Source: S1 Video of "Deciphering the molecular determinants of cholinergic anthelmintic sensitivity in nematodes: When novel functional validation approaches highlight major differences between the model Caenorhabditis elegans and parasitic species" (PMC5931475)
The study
The authors examine acetylcholine receptor subunits that may be targets of the deworming drugs levamisole and pyrantel. They express subunits in Xenopus oocytes and in C. elegans, and set up RNAi by soaking larvae of Haemonchus contortus, a blood-feeding parasite of sheep, in siRNA.

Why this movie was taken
Soaking RNAi depends on the worms taking up siRNA from their surroundings, and the authors were assessing the second larval stage (L2) for this. The movie shows H. contortus L2 larvae in culture medium; the caption mentions no siRNA or drug. The paper's L2 culture medium contains Earle's salts and yeast extract, and the worms are of the Weybridge isolate. Single greyscale view, apparently transmitted light, with no fluorescent marker. One larva lies near the centre; parts of others appear at the edges. No labels, clock or scale bar are visible in the frames supplied; frame interval and magnification are not given.

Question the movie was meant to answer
What movements, of the whole body or inside it, do L2 larvae make in the medium, and do any bear on whether they feed?

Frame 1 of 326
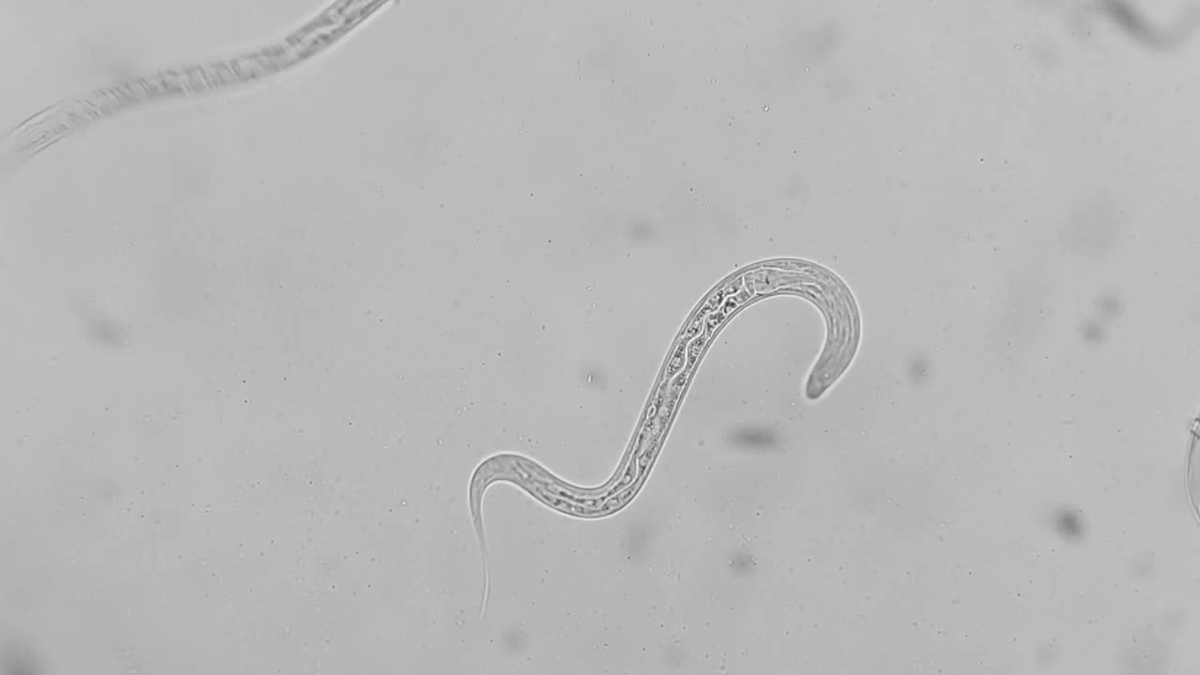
This is a free-living second-stage *Haemonchus* larva, a stage known to feed on bacteria before becoming a sheathed L3 that does not feed. At the blunt anterior end, the mouth leads into a muscular pharynx. In related rhabditid worms, its radial muscle opens the lumen to draw in fluid and particles, and valve plates in the terminal bulb crush food and pass it to the gut. Here the bulb appears as the clear swelling ending at a sharp junction with the intestine, with a small dark structure inside that is probably the valve. Behind it, granule-filled intestinal cells, probably rich in stored lipid, flank a zigzag lumen, and the body tapers to a fine tail.

Swimming uses separate muscle: in nematodes, acetylcholine excites body-wall muscle on one side while GABA relaxes the other, bending the body against its pressurised fluid and cuticle. The levamisole-sensitive receptors act in that body-wall muscle.

The larva is now held in an S-shape, with the head hooked and the tail bent the opposite way, so opposing muscle is probably contracted at different points along the body. The smooth outline and orderly gut suggest an intact animal, but one frame cannot show movement, pumping or swallowing. Body bending alone would not show feeding; motion of the bulb or gut lumen would be better evidence.

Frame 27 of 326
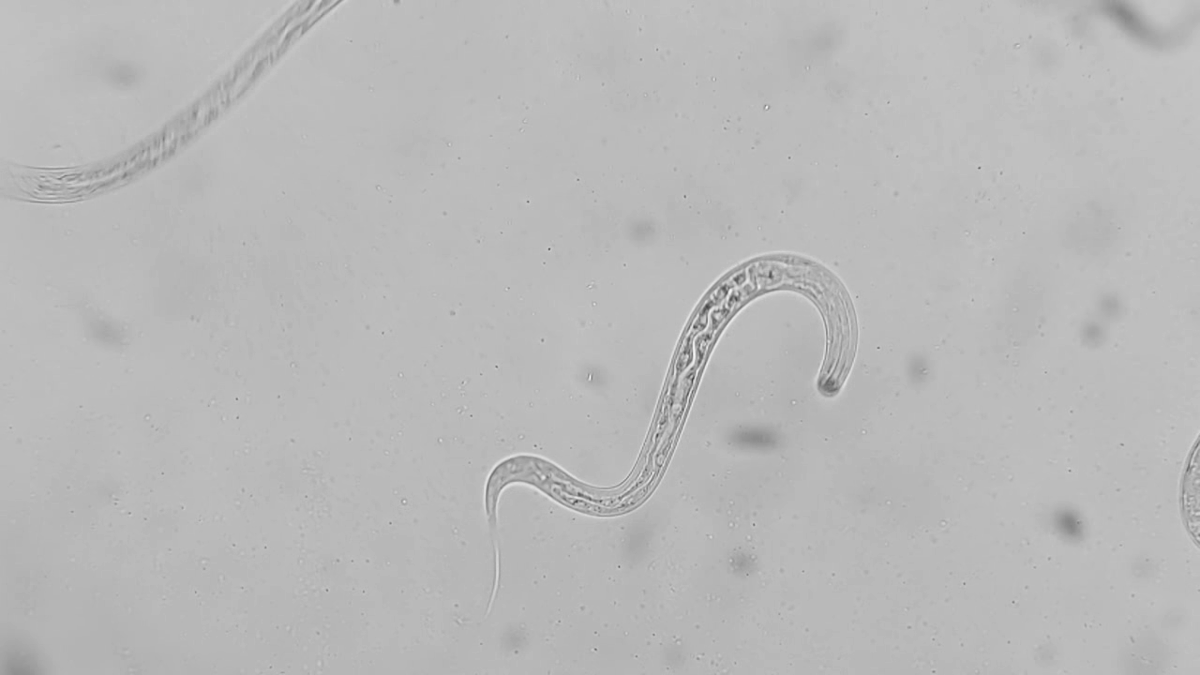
The central larva is pumping its pharynx while it searches with its head. The dark valve in the terminal bulb spreads from a compact spot into a forked, three-armed figure and closes again three times, at about frames 11, 18 and 24, while the bulb outline and gut junction stay sharp. Radial muscle in the bulb is probably opening the lumen at each spread; in *C. elegans*, its contraction opens the lumen, works the grinder and draws in food (PMC4791602).

The hooked anterior end opens slightly, curls further inward, then opens again, while the body holds its S-shape with little net travel. Muscle on opposite sides of the head and neck is probably alternating in tension. In *C. elegans*, this region has finer motor control than the rest of the body, allowing head searching without full swimming.

The neighbouring larva sweeps its anterior part into a deep bend, hooks its tip back, then swings out and curves the opposite way. That reversal fits alternating body-wall muscle contraction, so this medium permits vigorous bending and the central larva's restraint is probably behavioural.

Pumping shows that the feeding organ is working, but no material can be followed into the gut.

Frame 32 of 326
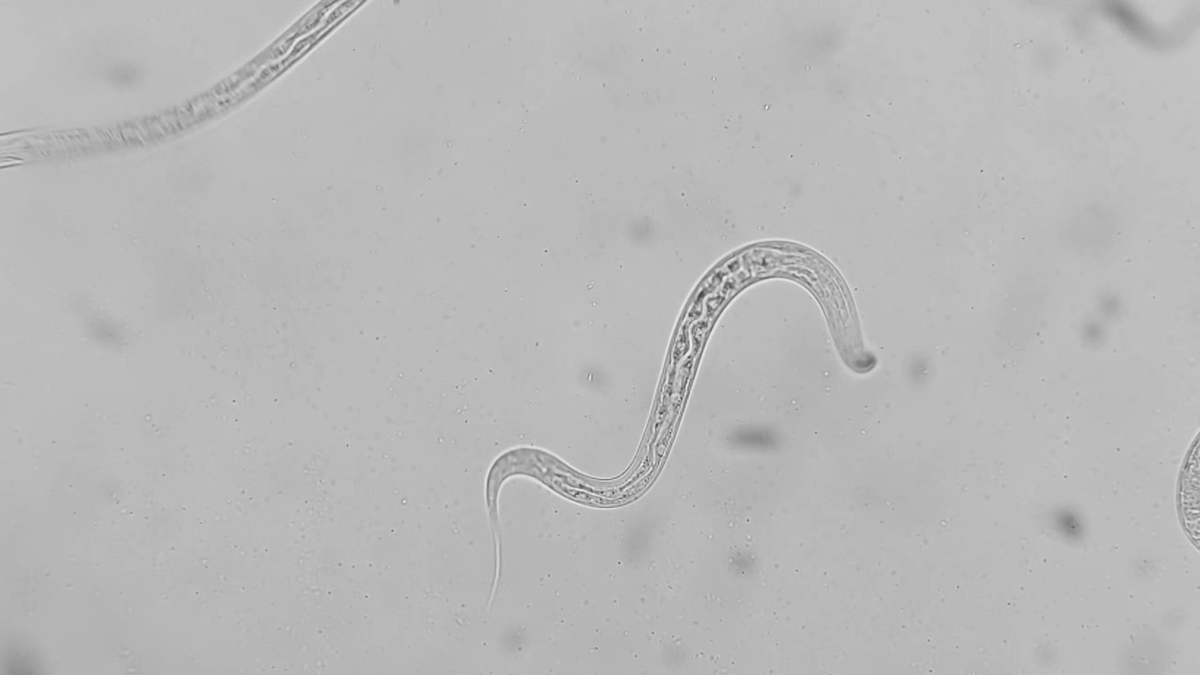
The central larva is unfolding its head hook, progressively rather than in a jerk, and the extreme tip now turns outward against the remaining neck curve. This local counter-bend suggests that the muscle nearest the mouth is driven separately from the muscle just behind it, as in the finely controlled head of *C. elegans*. The mid-body and tail keep their S-shape and drift only slightly, so this remains head searching, with no propulsive wave visible along the trunk.

The neighbour's trunk swings sideways as its curve flattens, probably as tension shifts between opposing body-wall muscles. Its granular intestine travels with the body wall, so this is whole-body bending rather than independent gut movement.

The central bulb drifts out of focus here. Its valve changes form near frame 30, about one cycle after the last clear pump, which suggests that pumping continues, but this cycle is too blurred to be sure. The sinuous gut lumen keeps much the same course, giving no sign of passing contents.

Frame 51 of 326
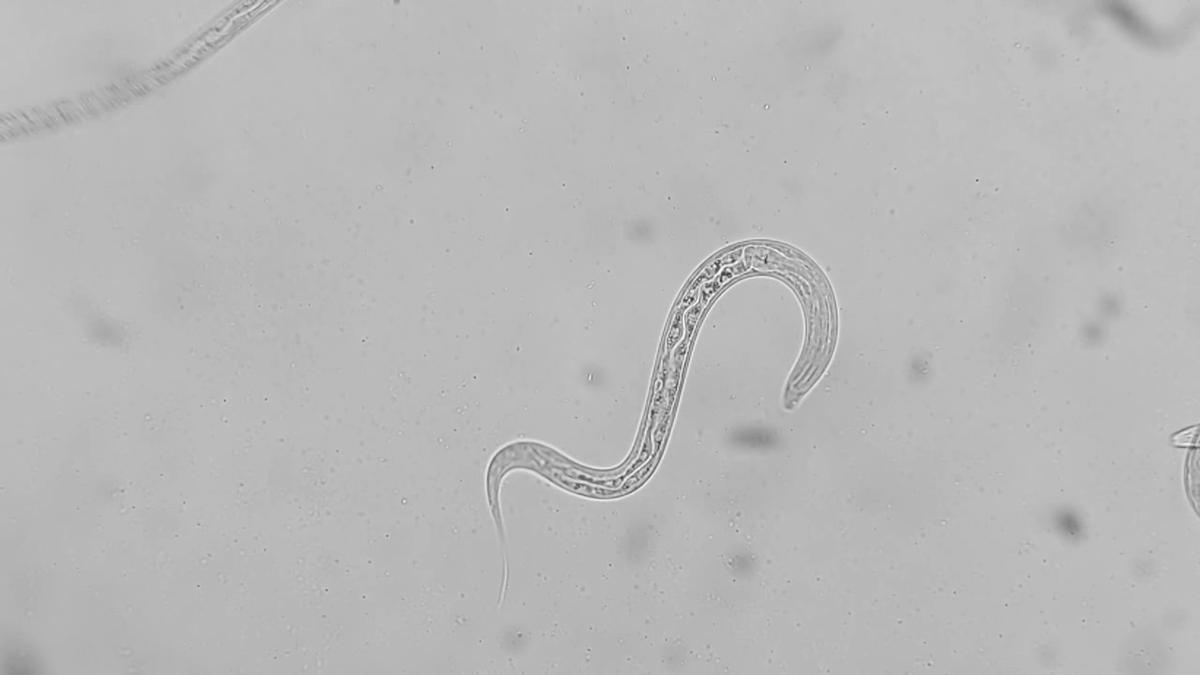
The central larva completes another head search: the head first swings outward, then the neck muscle on the inner side of the curve probably shortens and the whole pharyngeal region curls in, until it begins to reopen. The bend stays largely in front of the intestine. The trunk keeps its S-shape and the fine tail tip shifts only slightly, so the contraction is not passed back as a swimming wave.

The neighbour's trunk meanwhile reverses its curve and returns to nearly its starting shape, then flattens again. This is roughly one full bending cycle, about 20 frames, while the central head takes most of that time for a single inward sweep. Swimming and head searching therefore run at different rates here.

Pumping runs faster than either. With the bulb back in focus, its valve spreads and closes at about frames 36, 41 and 47, so the pharynx makes three pumps during one sweep of the head. This separate timing fits the pharynx having its own muscle and nerves, as known in *C. elegans*. The mouth has lost its dark look, supporting tilt or focus as the earlier cause. No swallowed material can be identified.

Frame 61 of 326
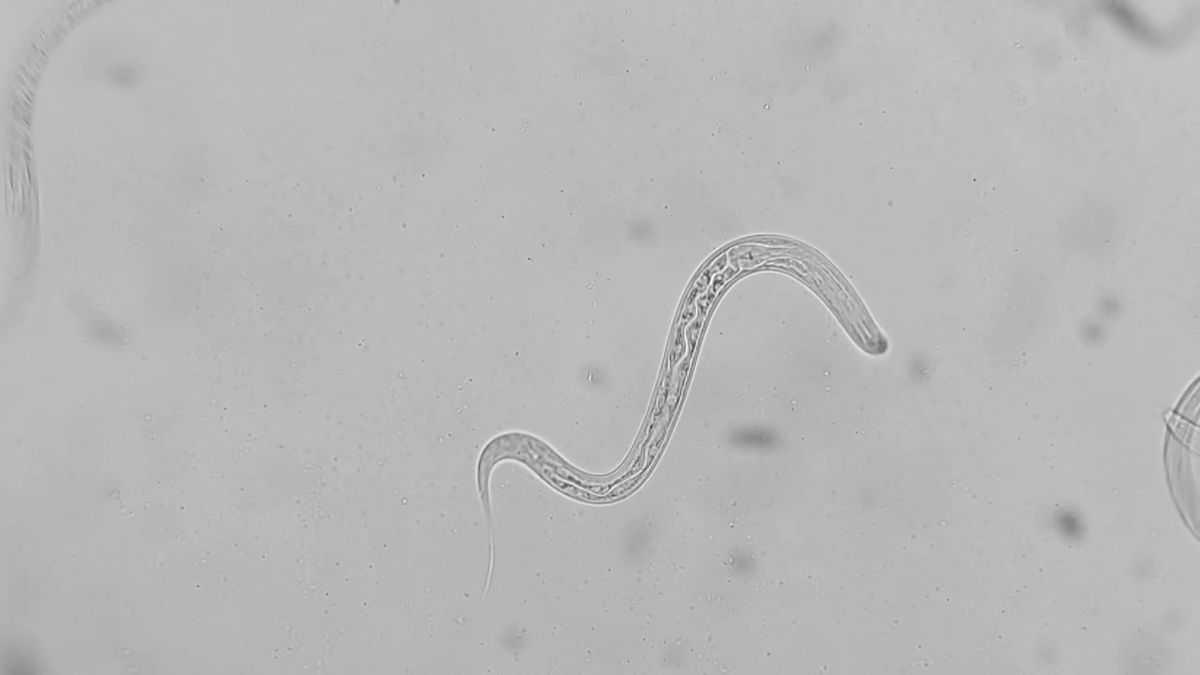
The central larva releases its head hook: the neck uncurls until the pharyngeal region is almost straight and points outward. Most of the swing comes early, with the head blurred by speed or a tilt out of focus, then opening slows. Inner neck muscle has probably relaxed while the outer side shortens, perhaps helped by elastic recoil of the stretched cuticle. The trunk keeps its S-shape and the tail barely shifts, so this reversal is again confined mainly to the head and neck.

The neighbour is still swimming: its trunk swings back, its head arcs into view, then the tip curls and sweeps away as the bend continues. A third larva at the opposite edge also shifts its curved body, so activity is not limited to one animal.

The central larva pumps through the swing: the bulb valve spreads at about frames 55 and 60 and is compact between. The neck's release therefore does not interrupt the pharyngeal rhythm. The central mouth is dark again as the head turns outward, fitting orientation or focus better than swallowed material, and no contents can be followed along the zigzag gut lumen.

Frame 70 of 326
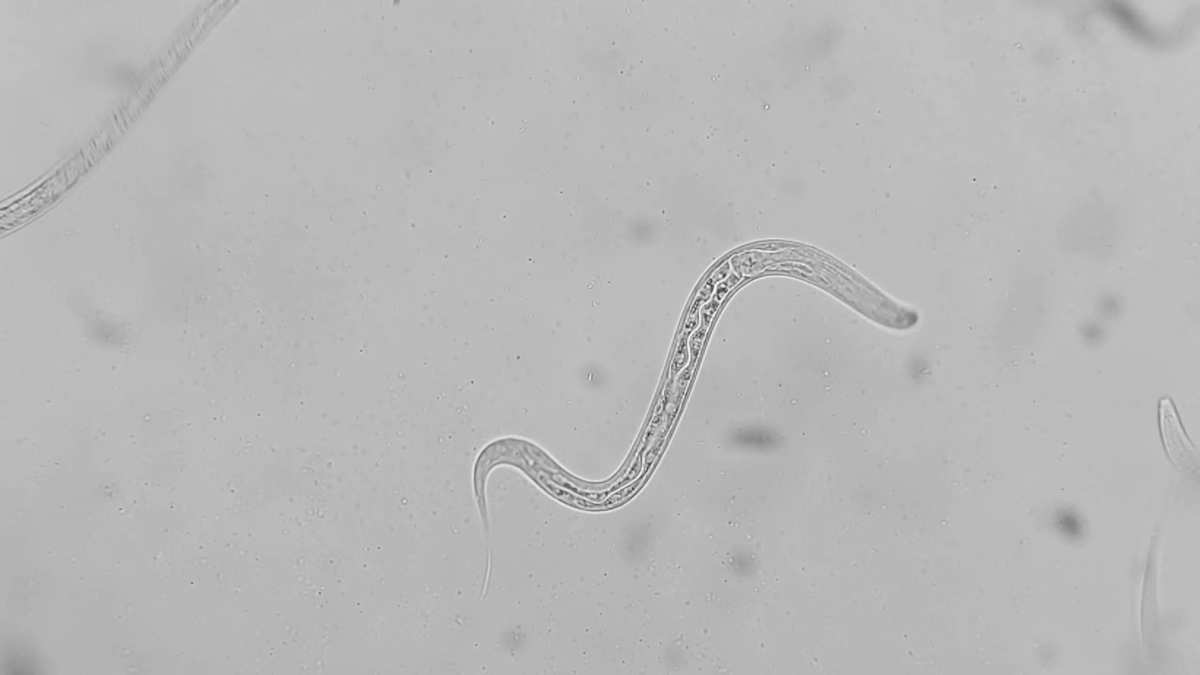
The central larva goes on opening its neck, but not smoothly: the head hesitates and dips slightly inward, then swings out again and relaxes the neck arch further. Tension between the opposing head and neck muscles is probably being adjusted in small steps, as expected of searching. The trunk drifts slightly but keeps its S-shape, so again no swimming wave follows.

The neighbour keeps swimming. Its trunk passes from one curvature through nearly straight to a shallow opposite bend, and later one stretch almost stops while the part beside it still moves. Different body regions are therefore out of phase, as a travelling bend would require. The third larva also unfolds, exposing a blunt, probably anterior, end.

The central bulb's valve opens twice, at about frames 64 and 69, from a compact mark into a forked one and back. Each open phase lasts about two frames while the bulb outline barely alters, so slight rolling or focus is an unlikely cause. Pumping is therefore repeated and regular, although no contents are seen moving into the gut.

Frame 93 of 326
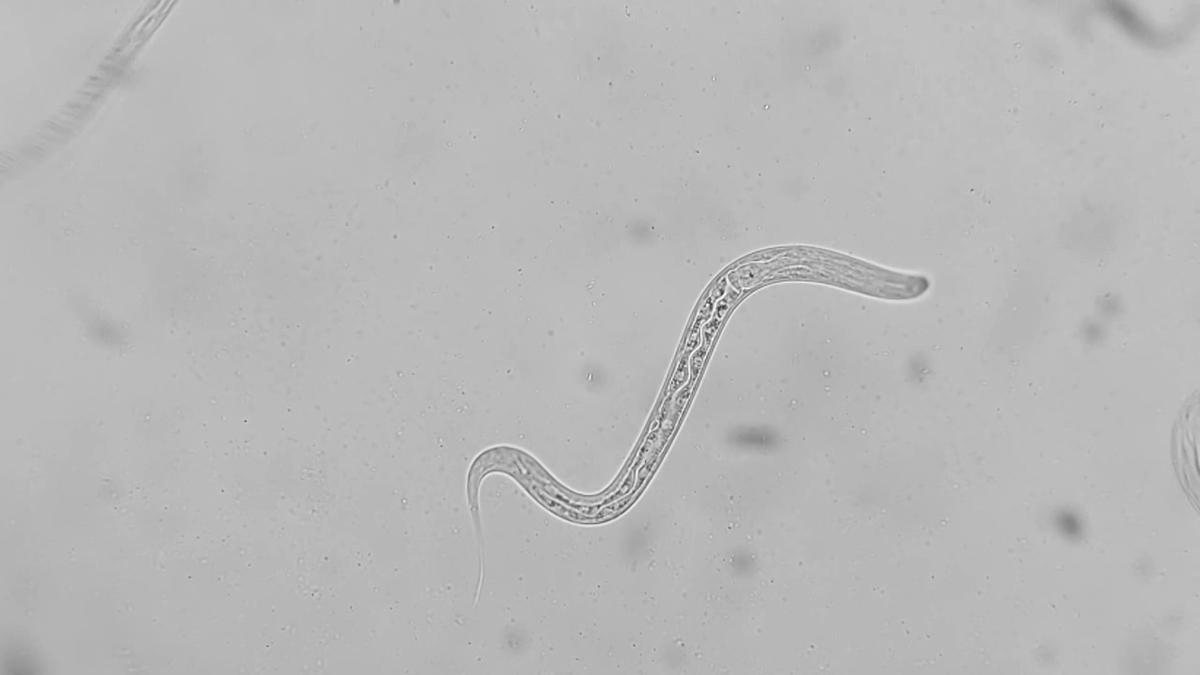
The central larva makes another small in-and-out head search. The head pauses, edges outward, dips back in, then swings out further than before, so the pharyngeal region now lies nearly straight. Neck muscle on the inner side of the arch probably contracted briefly and then released. Behind it the trunk and tail bend shift slightly tailward but keep their S-shape. This is probably passive recoil from the head swing, because no bend travels along the body.

The neighbour's trunk reverses its curvature and swings back to roughly its starting shape in about 20 frames, close to its earlier cycle. That repeat suggests sustained rhythmic swimming, in contrast to the central larva's irregular searching. The third larva draws its blunt end out of view and shows a bent trunk instead, so it is also active.

The central larva pumps four times, its valve spreading at about frames 74, 79, 84 and 90. At five to six frames per cycle the pharynx runs nearly four times as fast as the neighbour's swimming, and its regularity contrasts with the uneven head search. The gut lumen keeps its zigzag, with no passing contents resolved.

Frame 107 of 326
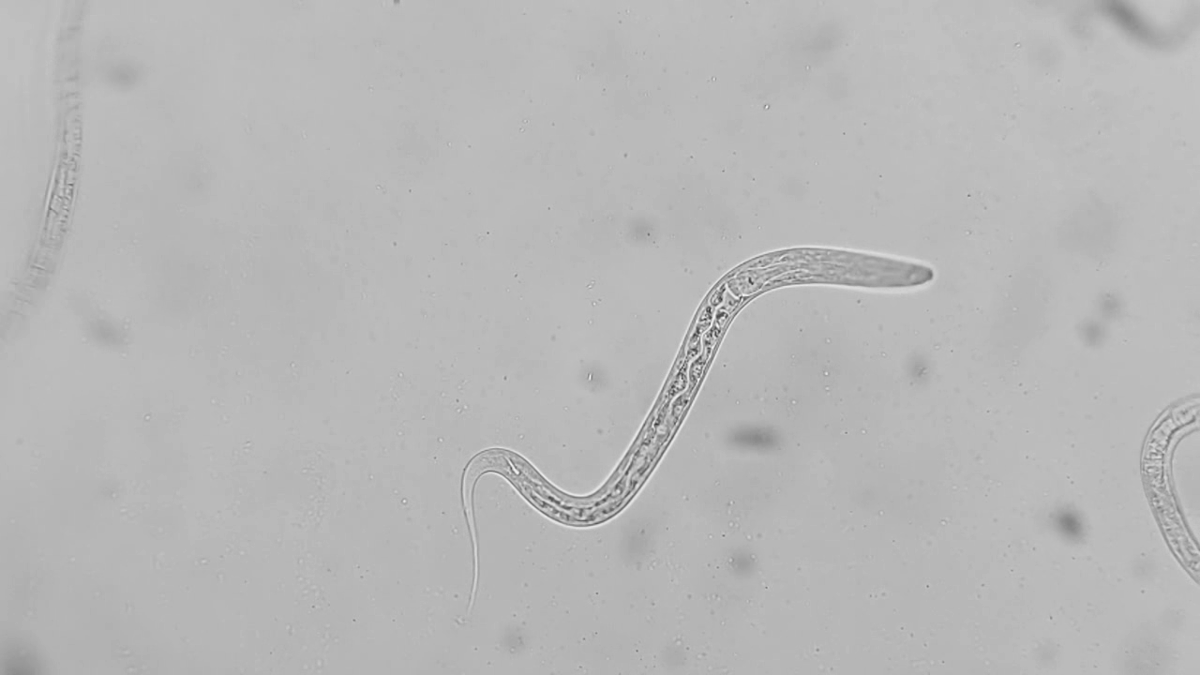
The central larva nearly stops searching but keeps pumping. The bulb valve spreads at about frames 94, 99 and 104, and with each spread the lumen of the front pharynx appears as a long pale line that vanishes as the valve becomes compact again. Front pharynx and bulb therefore open almost together, as in a *C. elegans* pump, where radial muscle of both contracts nearly simultaneously and draws in fluid and food (PMC4791602).

The head dips slightly inward, swings back out and then holds almost straight, so opposing neck muscles are probably close to balanced, with only small adjustments. The S-shape persists, while the rear bend and fine tail shift a little further tailward. This could be slow slippage or a weak change in muscle tension, but no travelling bend follows.

The neighbour is still swimming. Its trunk first draws back toward the edge and a narrow body end appears briefly, then the trunk sweeps quickly into view as a long arc and begins to swing away. The third larva brings a tightly curved, granular stretch of trunk into view, also by bending or drifting.

No contents can be followed along the gut; the rear lumen looks fainter, more likely from focus or rolling than emptying.

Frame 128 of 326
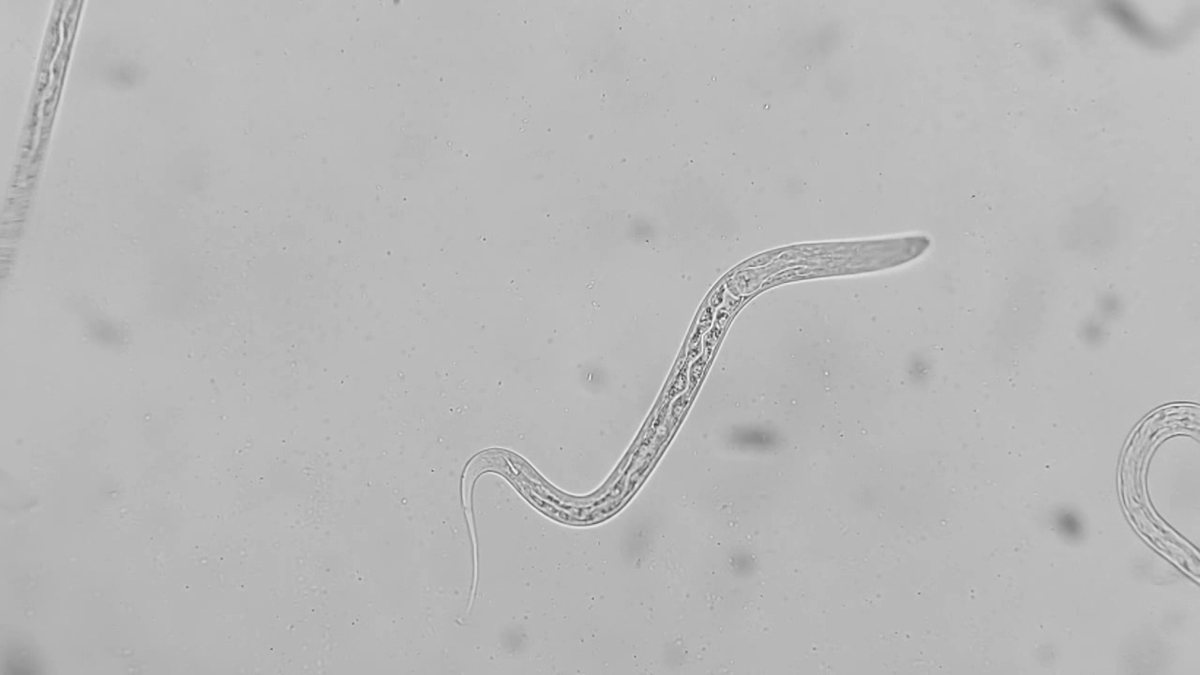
The central larva resumes slow head searching: its head dips slightly inward, then swings steadily outward, pauses and edges on, so the pharyngeal region now leans past the straight line it held before. Outer neck muscle has probably taken over from inner muscle in small steps. The earlier near-stop was therefore a pause in searching. The trunk and tail hardly move, even as the head swings, so the S-shape is being held steadily and no bend is passed backward.

The neighbour pulls its trunk sharply away, returns more slowly until the granular intestine and its wavy lumen lie in view, then begins another swing out. This uneven stroke fits continued swimming. The third larva gradually brings a tight bend further into view, by bending or drifting.

Pumping continues through pause and swing, with valve spreads at about frames 110, 116, 121 and 126. The front pharyngeal lumen opens as a pale line each time and closes again, while the bulb outline changes little. Two linked parts changing in step argue against neck turning or focus as the cause. Fluid is probably being drawn in, but its passage into the gut is not seen.

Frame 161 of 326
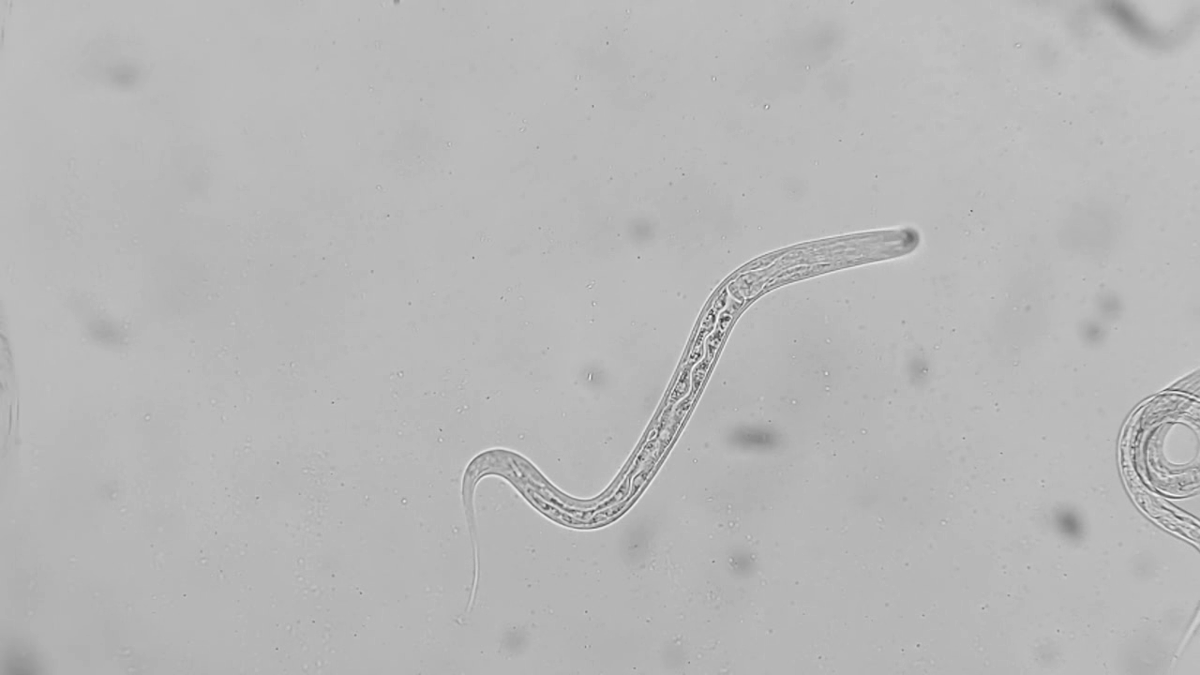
The central larva makes a nod confined to the front of its head: after staying nearly straight, the tip curls inward, deepens its hook, then reopens until the pharyngeal region is straight again. Inner-side muscle near the mouth has probably shortened and then released, while the neck behind it changes little and the trunk and tail hold their S-shape. This is finer than the earlier whole-neck hooks and again sends no wave backward.

The third larva winds into a tight coil. Its head sweeps across and around its own loop, then slips behind the edge, leaving overlapping turns. This makes active bending the better reading of its earlier tight curve, with contraction probably biased to one side along much of the body. The moving head argues against rigid paralysis. The swimming neighbour has mostly left view, with only its edge reappearing.

The central larva pumps six times, at about frames 133, 138, 144, 149, 155 and 161. The front lumen opens with the valve or about one frame before it, so opening probably begins toward the mouth. Pumping carries on at the same pace while the tip is hooked. No contents are seen passing into the gut.

